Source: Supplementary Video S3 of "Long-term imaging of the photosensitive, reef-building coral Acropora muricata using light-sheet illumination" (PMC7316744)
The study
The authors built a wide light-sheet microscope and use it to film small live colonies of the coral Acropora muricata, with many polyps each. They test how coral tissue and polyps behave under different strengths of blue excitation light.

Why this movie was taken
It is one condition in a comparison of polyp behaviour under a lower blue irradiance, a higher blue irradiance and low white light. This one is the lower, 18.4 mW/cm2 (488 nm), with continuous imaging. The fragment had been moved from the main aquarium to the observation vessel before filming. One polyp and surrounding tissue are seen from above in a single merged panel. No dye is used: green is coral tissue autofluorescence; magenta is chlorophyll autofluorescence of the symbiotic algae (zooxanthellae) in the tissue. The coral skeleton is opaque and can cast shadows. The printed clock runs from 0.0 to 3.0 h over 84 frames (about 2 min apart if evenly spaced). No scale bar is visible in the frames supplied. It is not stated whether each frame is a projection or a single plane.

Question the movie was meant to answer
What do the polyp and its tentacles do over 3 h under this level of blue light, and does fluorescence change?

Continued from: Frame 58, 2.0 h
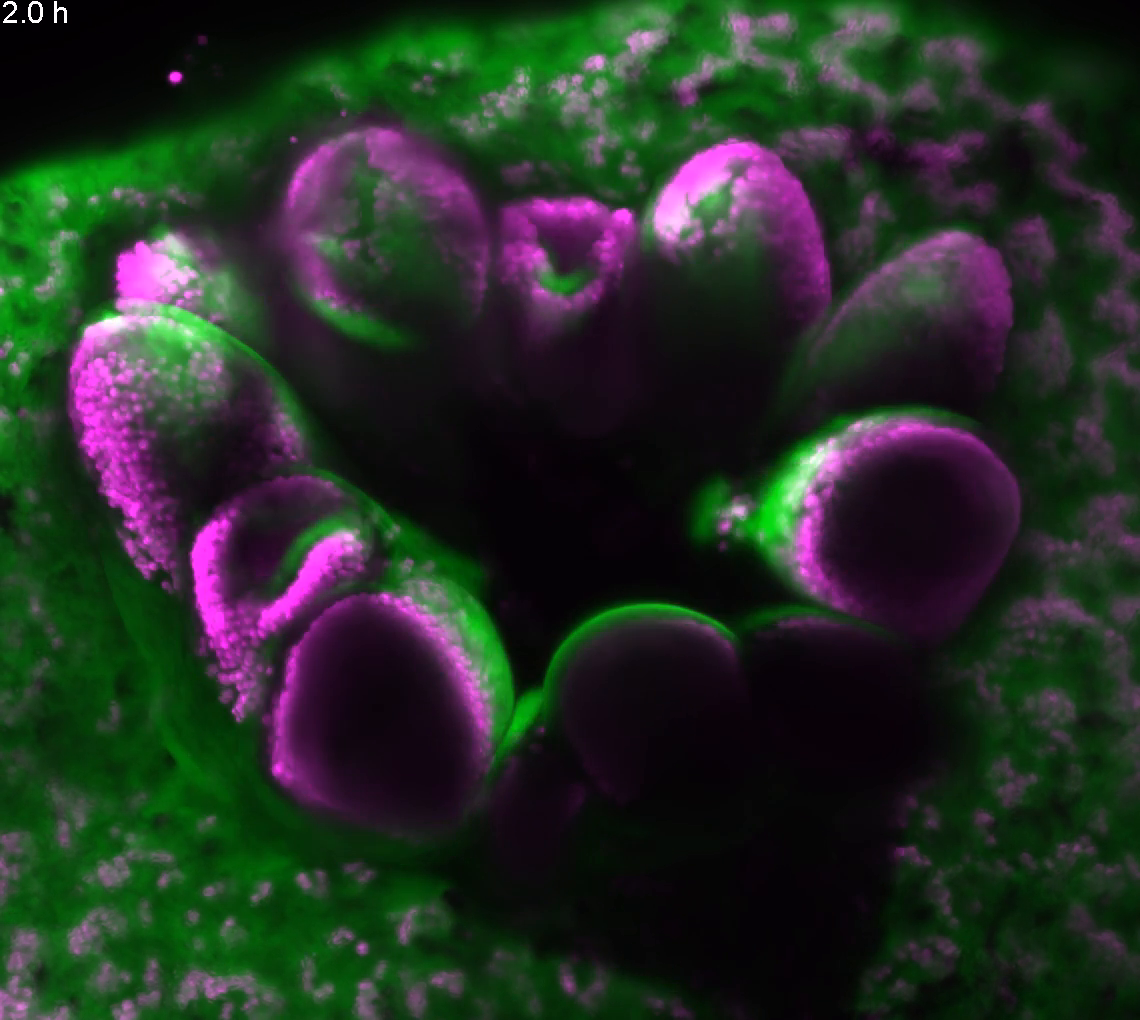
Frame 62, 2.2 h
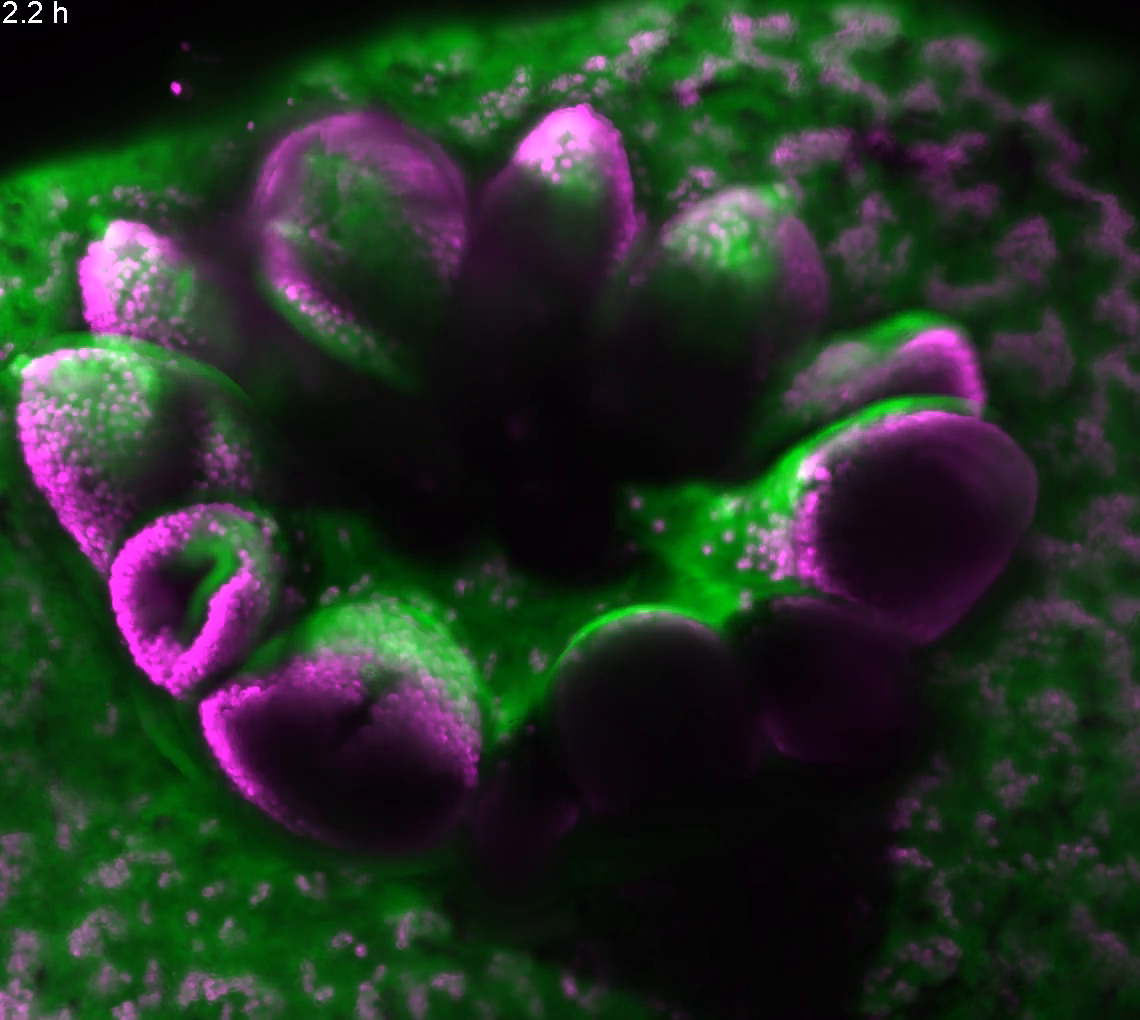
The polyp relaxes from its fourth contraction and reopens, then two tentacles shorten on their own. Over the first three frames the crown leans outward and the algae-dotted oral disc spreads from both sides of the mouth until it joins beneath the inner tentacles. Its return again suggests that the gastric cavity refills as muscle relaxes.

The small notched tentacle gives the clearest view of a tip unfolding: its host-lined notch flattens and tilts, becomes a rounded knob, and within another frame lengthens into a smooth cone. This supports an infolded tip pushed out by fluid, though turning contributes. The persistently folded tentacle instead keeps its hollow, now ringed by algae with the host-fluorescent band inside, as expected for a dimpled tip.

In the last frame one tentacle drops to a low stub, and the large one opposite tilts or shortens, bringing algae and a central pucker into view. The disc stays spread, so these are local contractions. Coenosarc fluorescence shows no clear loss.

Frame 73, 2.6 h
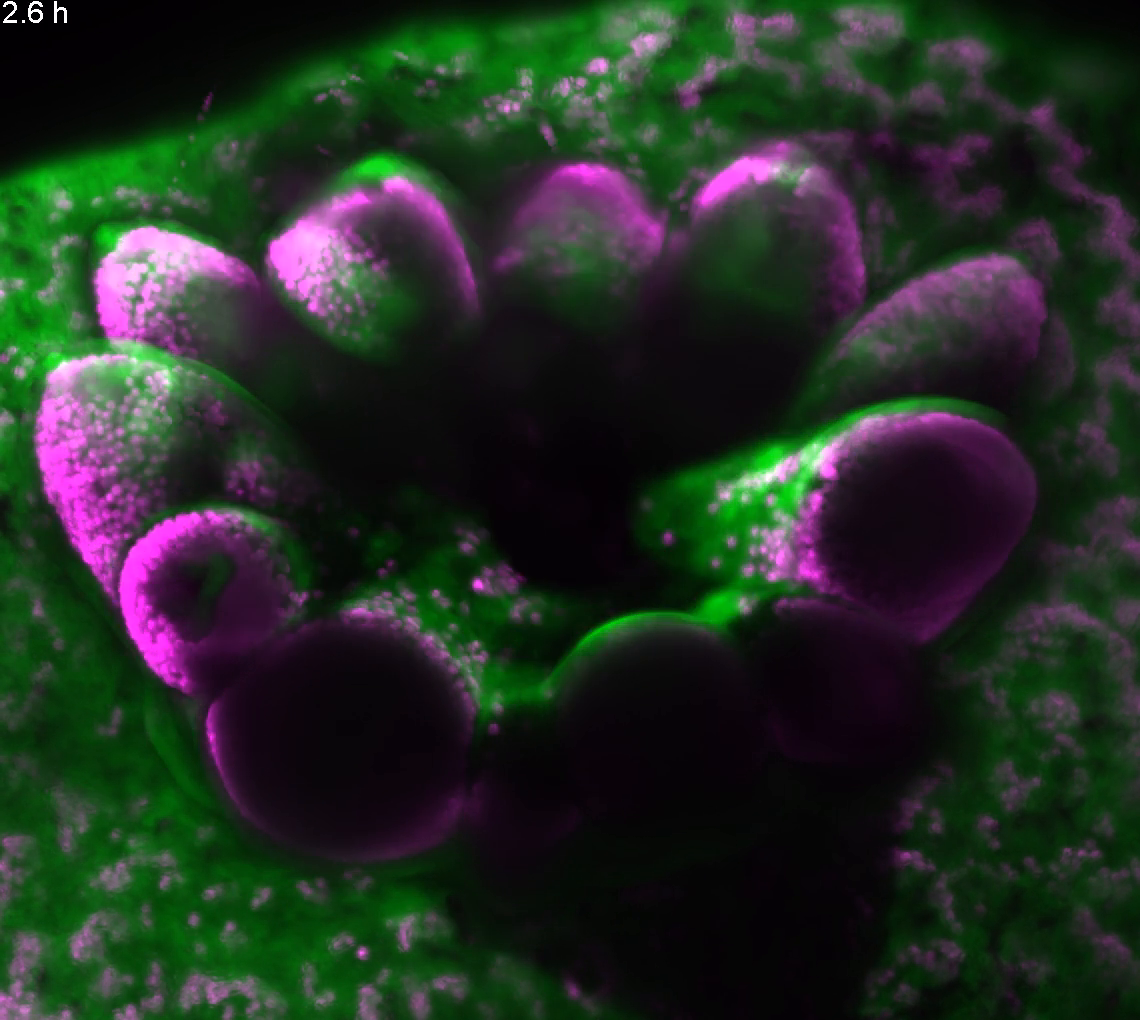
The polyp twice draws in and re-expands its disc and parts of its crown while staying open, then shortens the tentacles on one side. The dropped tentacle re-extends within a few frames and the large puckered one regains its smooth dark face, so both local contractions were brief. Near 2.3 h, and again near 2.4 h, the exposed algae-dotted disc shrinks to less than half its recent area as a large round tentacle beside it narrows. Most of this reverses within one or two frames. Both withdrawals are at least as deep in the disc as the one at 2.0 h, so they are probably further partial contractions, in which column or disc muscle shifts gastric fluid.

The disc is widest at about 2.5 h. By 2.6 h two tall tentacles, which were long just before, are blunt, and the adjacent large round one has tilted or narrowed, exposing a grain-studded flank and host-fluorescent tip. The disc has begun to shrink in the same frame but remains well exposed, and tentacles across the mouth stay extended, so control is still partly local.

The dimpled tentacle's hollow shrinks as its host-lined band dims, perhaps as its tip begins to unfold, though its swollen neighbour probably also shades it. Some chlorophyll-bright specks lie over coenosarc behind the shortened tentacles in the last frame, possibly shed algae or mucus, but their source is not visible. Coenosarc fluorescence shows no clear loss.

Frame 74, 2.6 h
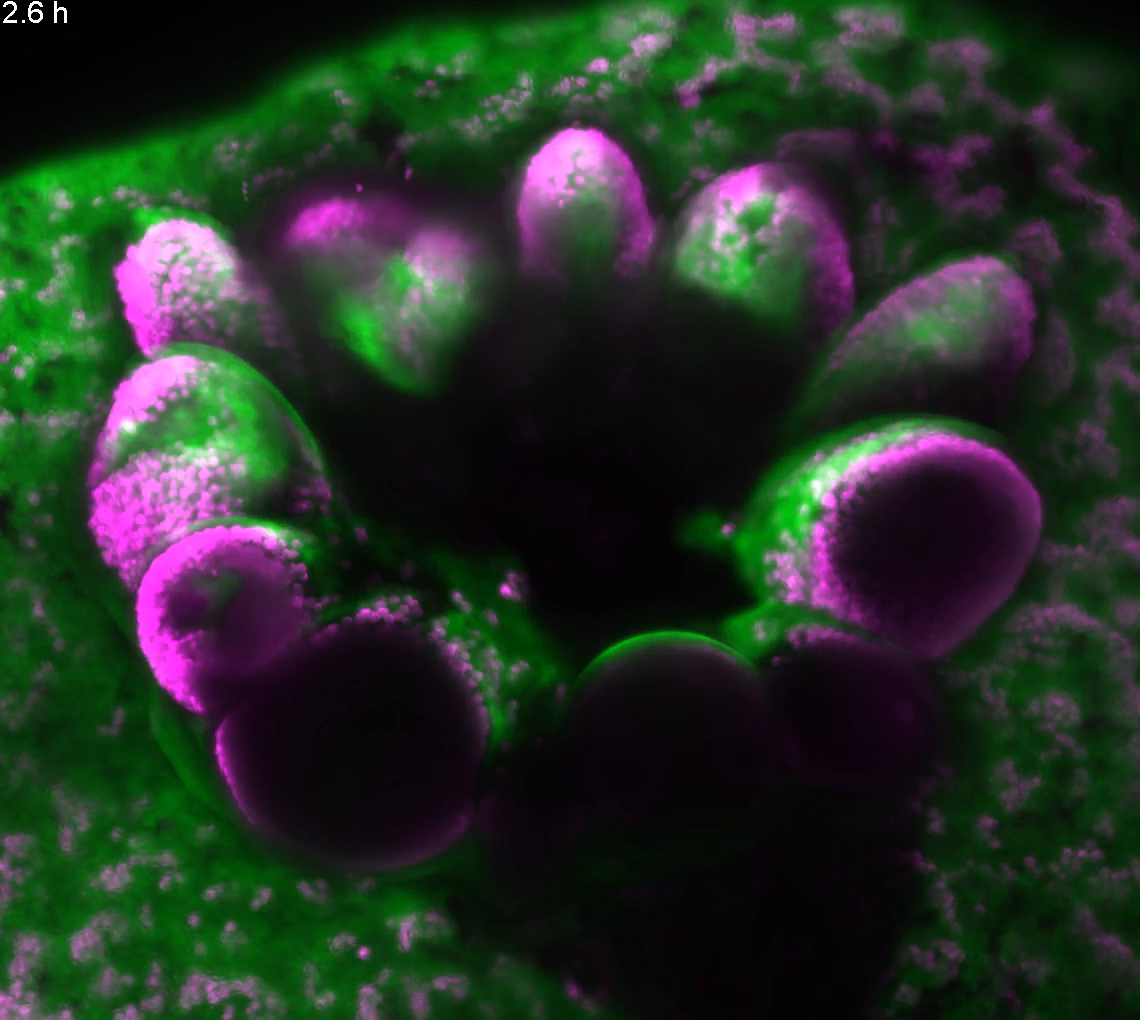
The polyp draws in its crown again, as the one-sided shortening spreads to a neighbouring flank while the tentacles that shortened first begin to recover. The large tentacle on that flank and its neighbour shift toward the mouth while the coenosarc stays put, and the algae-dotted oral disc shrinks on both sides. Longitudinal and disc muscles are probably tightening together and displacing gastric fluid. Meanwhile one of the two blunted tentacles already re-lengthens from a low dome to a narrow, taller form with clear algal grains, so it is refilling rather than losing fluid. The other shortens slightly and shows a host-fluorescent, puckered tip. The contraction is therefore staggered around the ring, not simultaneous.

The large grain-studded tentacle shortens and shows a broad, algae-poor band between an algae-rich cap and its crowded flank. Its tip has probably puckered or creased, bringing host tissue to the surface; the change is too sudden to be algal loss. A neighbouring tentacle splits into two blurred lobes, which could be bending during acquisition or a second tentacle uncovered behind it. The dimpled tentacle's host-lined band keeps fading, but its hollow remains. Coenosarc fluorescence shows no clear loss.

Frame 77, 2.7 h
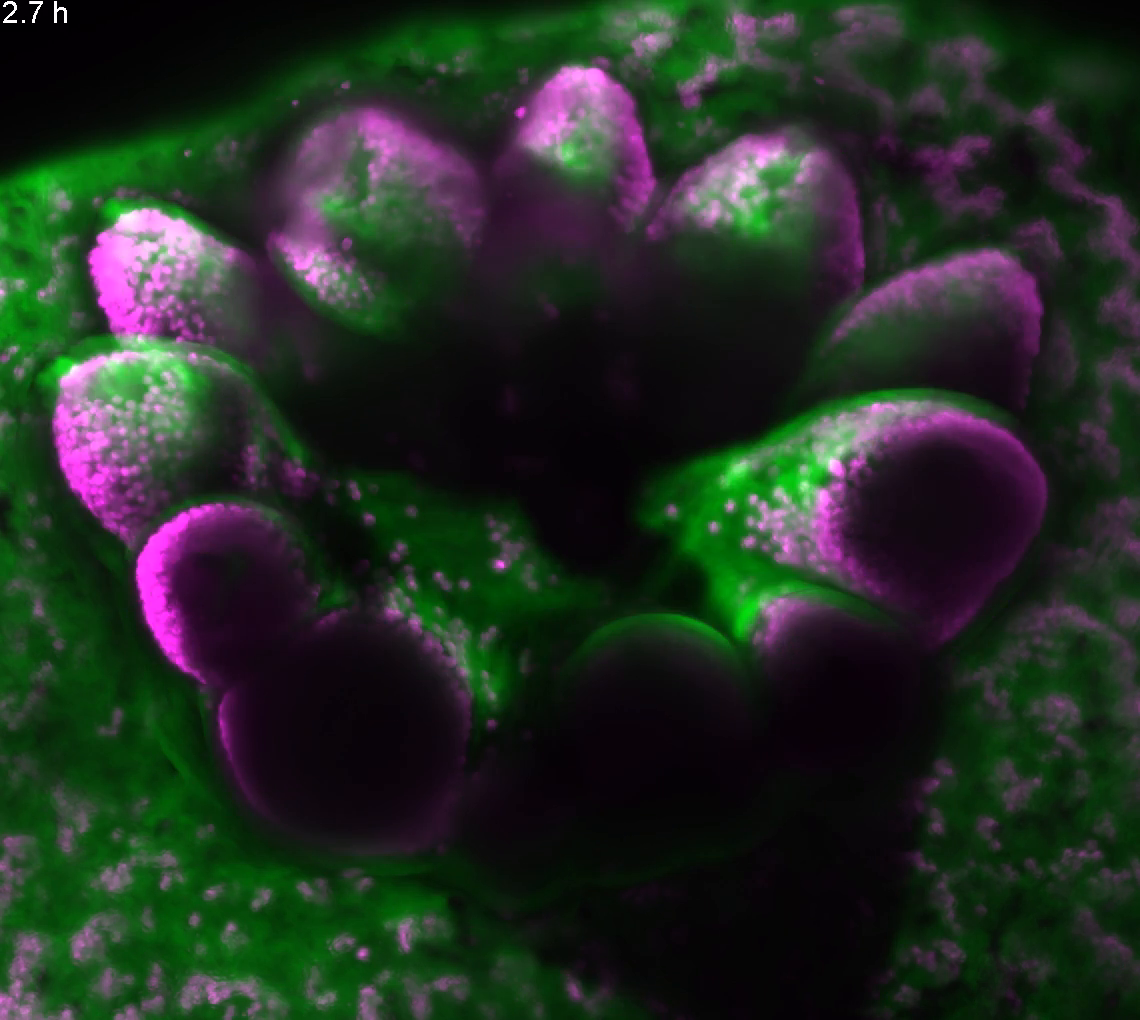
The polyp relaxes from the 2.6 h contraction and reopens over the next few frames. The tentacles lean outward again, and the algae-dotted oral disc spreads on both sides of the mouth, as expected if fluid refills the gastric cavity.

The large grain-studded tentacle loses its algae-poor band within one frame. Its algae become a continuous field of more widely spaced grains, consistent with a crease opening and the wall stretching. The two blurred lobes beside it resolve into one broad tentacle with a persistent cleft, so they were more likely one tentacle bent or folded than two. The dimpled tentacle's hollow gives way to a nearly uniform dark face, suggesting that its tip has filled out, though shading may hide remaining folds.

One dim tentacle beside the mouth briefly shows a host-fluorescent edge and algae around a pucker, then its face darkens again, probably a short local pulse. Coenosarc beside the outward-leaning tentacles dims, probably from cover or shade, while more distant areas hold their fluorescence.

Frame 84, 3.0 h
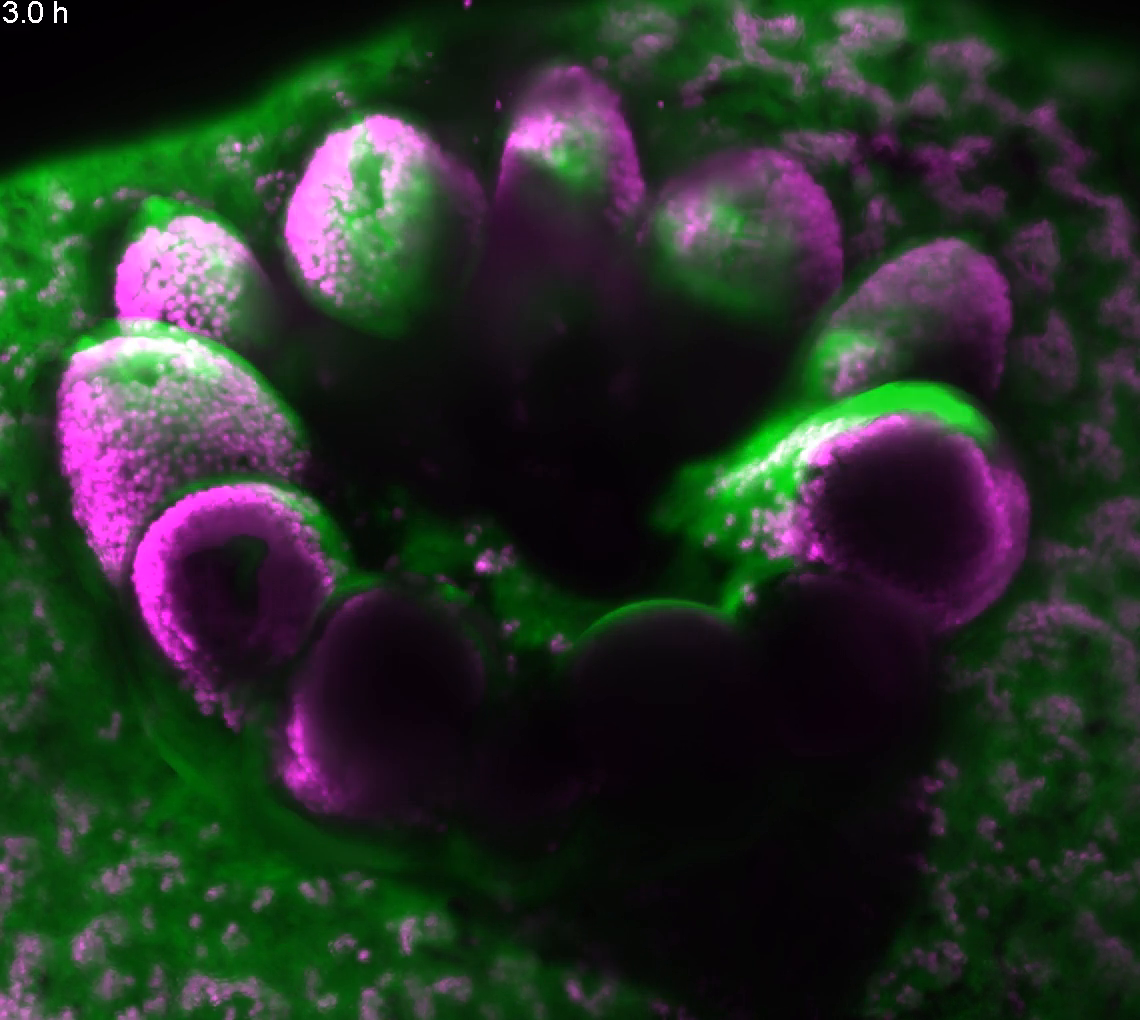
The polyp opens widely just before 2.8 h, then contracts in a staggered sequence and ends the movie still partly open. At 2.8 h one tall tentacle collapses to a broad, low dome within two frames. By 2.9 h it is already rising again as two neighbours shorten in turn. The cleft one becomes a compact knob, its fold replaced by crowded algae around a host-fluorescent slit, probably as longitudinal muscle shortens and puckers it. The algae-dotted oral disc narrows over the same frames, almost vanishing on one side before it returns there.

At 3.0 h the large round tentacle on one flank abruptly narrows and draws toward the mouth. Its neighbour shows a dark hollow inside an algal ring, while the large tentacle opposite gains a thick host-fluorescent band, consistent with turned or less stretched epidermis.

Coenosarc algae reappear beside the withdrawn tentacles, supporting the earlier reading of cover or shade. A chlorophyll-bright strand lies beside the knob only at 2.9 h, possibly mucus carrying algae, but its source is not visible. Distant lit coenosarc holds its fluorescence through this interval. Its host signal is 0 to 20% below the start of the movie, most of that lost in the first 0.3 h, while its chlorophyll is about the same or higher. Steady bleaching is therefore not seen. The contractions cannot be attributed to blue light from this polyp alone.

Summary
The polyp works as a hydrostat: its muscles act against fluid in the gastric cavity and hollow tentacles, carrying algae in the gastrodermis with them. At 0.0 h the tentacles were short, crowded and partly crumpled. By 0.5 h they had swelled and spread into a ring, probably as longitudinal muscle relaxed and fluid entered. A fast, near-synchronous shortening at about 0.6 h interrupted the opening, then reversed. Wide openings, for example near 1.2, 1.7, 2.2, 2.5 and 2.7 h, exposed the algae-dotted oral disc. Further partial contractions, shown by disc withdrawal, tentacle shortening or both, came near 0.8, 1.4, 1.8, 2.0, 2.3, 2.4, 2.6 and 2.9 h, and re-expansion followed those before the last. Single tentacles also collapsed and recovered alone (1.7, 2.2 and 2.8 h), and some contractions passed from tentacle to tentacle, so local control probably overlies polyp-wide coordination. The polyp ended partly open at 3.0 h. Most large fluorescence swings in tentacles followed turning, shading or depth, since the algae reappeared when posture changed.

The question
The movie answers the behavioural part clearly for this one polyp: it opens within about 0.5 h and stays open, with brief partial contractions and no full closure. Blue light is not needed for either behaviour. In the paper's white-light movie a polyp opens within about 0.4 h and briefly contracts near 0.5 and 1.9 h. The pulses here also differ from the response to strong blue light: in the low-to-high irradiance movie, tentacles shorten progressively over hours and remain stubby. These are single polyps, and a modulating effect of blue light remains possible.

Fluorescence is answered partly. Host signal beside the crown falls by about a third to a half in the first 0.3 h, as the crown opens. In distant lit coenosarc it falls by 0 to 20% over 3 h, mostly at the start. Chlorophyll there ends about the same or higher. A wedge of coenosarc behind the crown loses both signals by 0.4 h, almost certainly to the tentacles' shadow. Steady bleaching is therefore not seen, whereas host signal in the high-irradiance movie drops by roughly half or more. Tissue height, focus and slow drift of the fragment, about 3% of the field, prevent an exact pigment measurement.

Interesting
1. Partial contractions recur irregularly, about 0.15 to 0.6 h apart. They could exchange gastric fluid or reflect spontaneous nerve activity; in Hydra, nerve cells coordinate spontaneous contractions (PMC3882753). I am confident they occur, but not in a rhythm. *Acropora* has opsins most sensitive near 472 to 476 nm (PMC9884665), so blue light could still modulate them. Tracking crown and disc area in many polyps under blue, white and infrared light would test this.

2. Tentacle tips pucker or dimple, with a host-fluorescent band inside an algal ring (2.2 h), and one unfolded into a smooth cone. Tips may invaginate when pressure falls, perhaps protecting stinging cells. I am moderately sure of infolding and unsure of its function. Fast three-dimensional imaging with muscle staining would distinguish it from turning.

3. Algae in one distant part of the coenosarc look hazy at 0.0 h but form a sharper branching pattern by 2.2 and 3.0 h. At the farthest corner their chlorophyll signal doubles while host signal stays nearly constant, which argues against loss of overlying host signal there. Drift into better focus or light is the simplest explanation; inflation revealing gastrodermal canals is a low-confidence alternative. Depth-resolved imaging with tracer in the canals, and fixed-focus controls, would test it.

